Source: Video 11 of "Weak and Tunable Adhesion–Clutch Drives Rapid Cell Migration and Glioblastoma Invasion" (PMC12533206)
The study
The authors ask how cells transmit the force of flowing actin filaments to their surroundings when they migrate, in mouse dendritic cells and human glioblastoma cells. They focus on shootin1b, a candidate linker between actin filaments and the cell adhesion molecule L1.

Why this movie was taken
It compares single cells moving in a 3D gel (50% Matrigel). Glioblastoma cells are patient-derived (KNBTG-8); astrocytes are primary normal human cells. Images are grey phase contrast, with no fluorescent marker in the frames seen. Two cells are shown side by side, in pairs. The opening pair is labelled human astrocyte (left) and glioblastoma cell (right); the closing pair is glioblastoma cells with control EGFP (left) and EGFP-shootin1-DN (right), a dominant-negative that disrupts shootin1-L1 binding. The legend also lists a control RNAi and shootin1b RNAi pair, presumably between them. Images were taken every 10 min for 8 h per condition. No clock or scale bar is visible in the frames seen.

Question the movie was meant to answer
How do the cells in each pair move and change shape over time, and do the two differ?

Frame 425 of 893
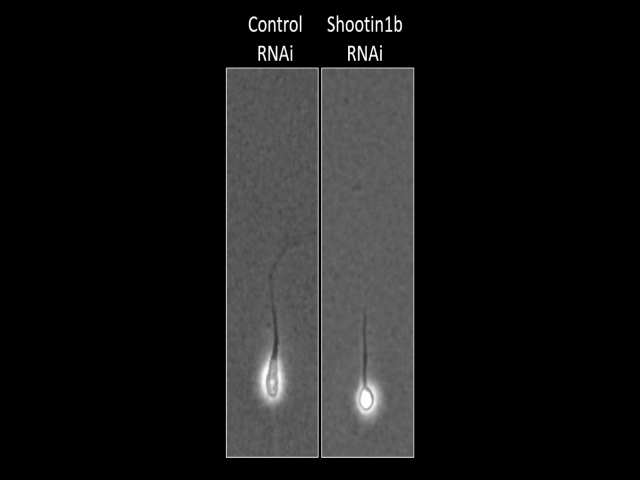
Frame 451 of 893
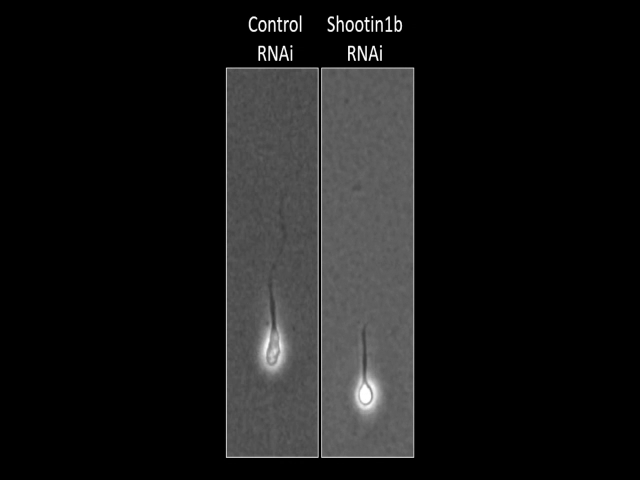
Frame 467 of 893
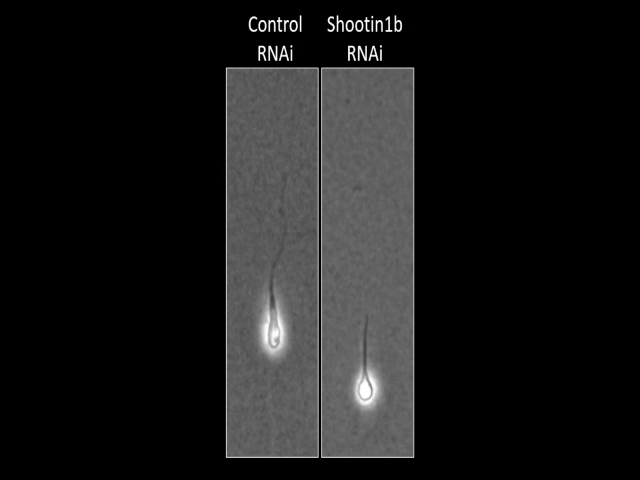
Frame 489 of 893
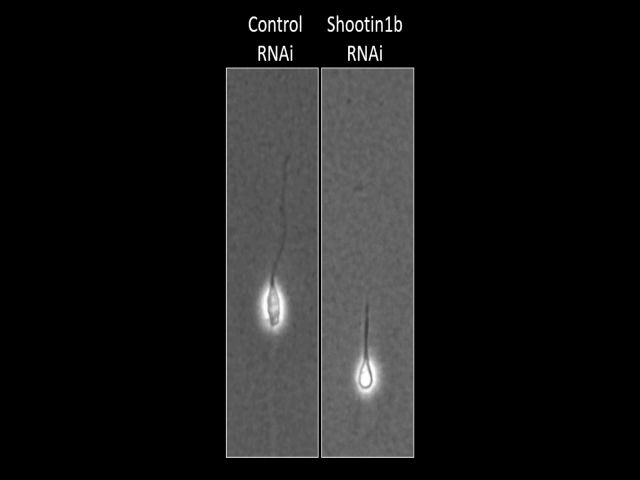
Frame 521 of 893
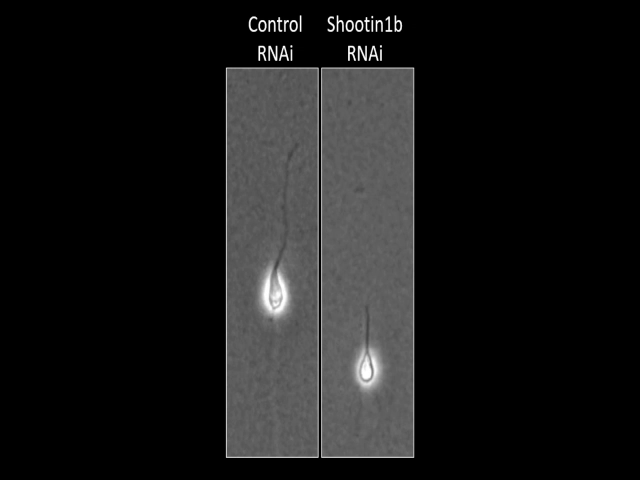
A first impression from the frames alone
The RNAi front stalls in one zone of gel while the soma slowly uses up the process. After its early growth, the tip oscillates within roughly one soma length and makes little lasting gain through 521. The soma creeps forward about one length, so the process ends clearly shorter than at 425-436. The control RNAi tip keeps advancing by several soma lengths and roughly keeps pace with its soma. This revises the notes' view that protrusion outpaces body movement in the RNAi cell, which holds only until about 425. Inference: with less clutch, actin may still polymerise at the tip, but flow and retraction cancel the gain while remaining grip drags the soma up. A local gel obstacle or a fine tip out of focus would look the same.

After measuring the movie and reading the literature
Knockdown tumour cell's front repeatedly slips back
In the one filmed tumour cell with less of the linker protein shootin1b, the thin front arm grew, snapped back by about a quarter and then made little net headway while the body crept forward; pauses of the front are also seen in cells with normal shootin1b, so the cause is untested.

What cannot be settled comes first. There is one shootin1b RNAi cell. Actin and adhesion are not visible, images are 10 minutes apart, and the only other cell with a disrupted clutch, the dominant-negative one, shows no retraction by the same test. The cause is therefore untested.

What is seen is partly what the first reader wrote. The RNAi cell's single leading process lengthens for two hours; then its tip stays inside a 31-pixel zone, less than the height of the soma with its halo, while the soma creeps forward. The process ends shorter: 64 pixels at 423-443, about 48 later, 41 in the last image. Frames after about 509 are a held image.

The time course differs from the headline. Most of the shortening is one event between 443 and 445: the tip drops back 15 pixels and the shaft near the soma swells as the distal part vanishes. That is a real retraction, and drift is too small to explain it. From 447 to 503 tip and soma then advance at similar slow rates and length is flat; only the last images shorten again. Counted by one rule, the RNAi tip makes four backward steps, of which two persist into the next sample. It later passes the zone where it had halted, which argues against a wall in the gel.

Is it a knockdown effect? The control RNAi tip gains about 125 pixels, its process lengthens, and it makes no counted backward step, though its early tip is faint and a bent tip seen at 421-429 later disappears. It also stalls: 22 frames within 10 pixels, as long as the RNAi cell's 20. The untransfected tip stays near the same height while its soma lunges forward, and the dominant-negative tip stands still from 721 to 793 while its soma follows. In the EGFP and untransfected cells the tracker jumps, so no retraction count is claimed there. A stalled front with an advancing soma is thus not special to lost shootin1b, and I favour the ordinary extend-then-follow cycle at 50%. A slipping, weakened clutch stays at 35%: it fits the paper's averages of faster actin flow, 39% less traction and 43% slower migration.

The paper prints this cell at 0, 4 and 8 h (Figure 7B) and plots speed, not tip or length; its 4 h panel falls just after the retraction. Reduced leading-process extension without shootin1 is known in neurons, and neurons in Matrigel normally extend and retract by 29%. What is left as new is a one-cell time course. The test is to count retractions and net tip gain in the 44 control and 48 RNAi cells already filmed.

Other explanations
1) Weakened clutch: the front loses hold and slips back (about 35%). For: 4 backward steps (2 persistent) in RNAi, 0 in control RNAi; paper's averages after knockdown: faster actin flow, 39% less traction, 43% slower migration. Against: n = 1; DN 0 of 1; flow and force were measured on flat substrates in other cells; 10-min images cannot show flow cancelling growth.
2) Local gel obstacle or low-adhesion patch (about 10%). For: tip halts twice near y~312-317. Against: it later passes to ~296-300.
3) Fine tip out of focus (<5%) for the 443-445 event. Against: proximal swelling, stable background. A filament too thin to see cannot be excluded; the single-sample steps at 457-459 and 471-473 are less safe.
4) Playback or drift artefact: excluded for the retraction; explains the still end 511-521.

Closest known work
Nearest, opened in passages: PMC7490296, review of the same group's neurons: shootin1 knockout lowers growth-cone traction, reduces leading-process extension and slows migration. Same protein and direction; olfactory interneurons, and no repeated retraction in the passages read. Original (Minegishi 2018) not opened.
PMC11790904 (passages): olfactory interneurons in 3D Matrigel extend and retract by 29% of process length; makes a ~25% retraction ordinary in a related cell.
PMC3904877 (passages): L1 knockdown neurons move more slowly but have longer leading processes: opposite length change.
PMC11082118 (passages): glioblastoma motor-clutch with integrin/CD44 and stochastic clutch failure.
PMC6503361: searched inside, no match. PMC9103681: abstract only.
Left as new: only a one-cell time course of tip retraction in a shootin1b-knockdown glioblastoma cell.

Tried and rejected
Drift as cause: too small. First tracker run failed on a missing even-numbered frame. Counting retractions in all five cells with one rule: usable in RNAi and control RNAi (threshold spread 2 px), weak in DN (8 px), unusable in EGFP (16.5 px) and at forks of the untransfected cell. The claim of a set-back at 503-505 was dropped. The claim that slipping is the leading account was lowered after the DN result. Stall length as a difference from control was rejected for the 10-px band: equal. Dark V-shaped speck near frame 431 in the control panel is taken as debris. Halo top stands in for the soma front, so lengths carry a few px of error.

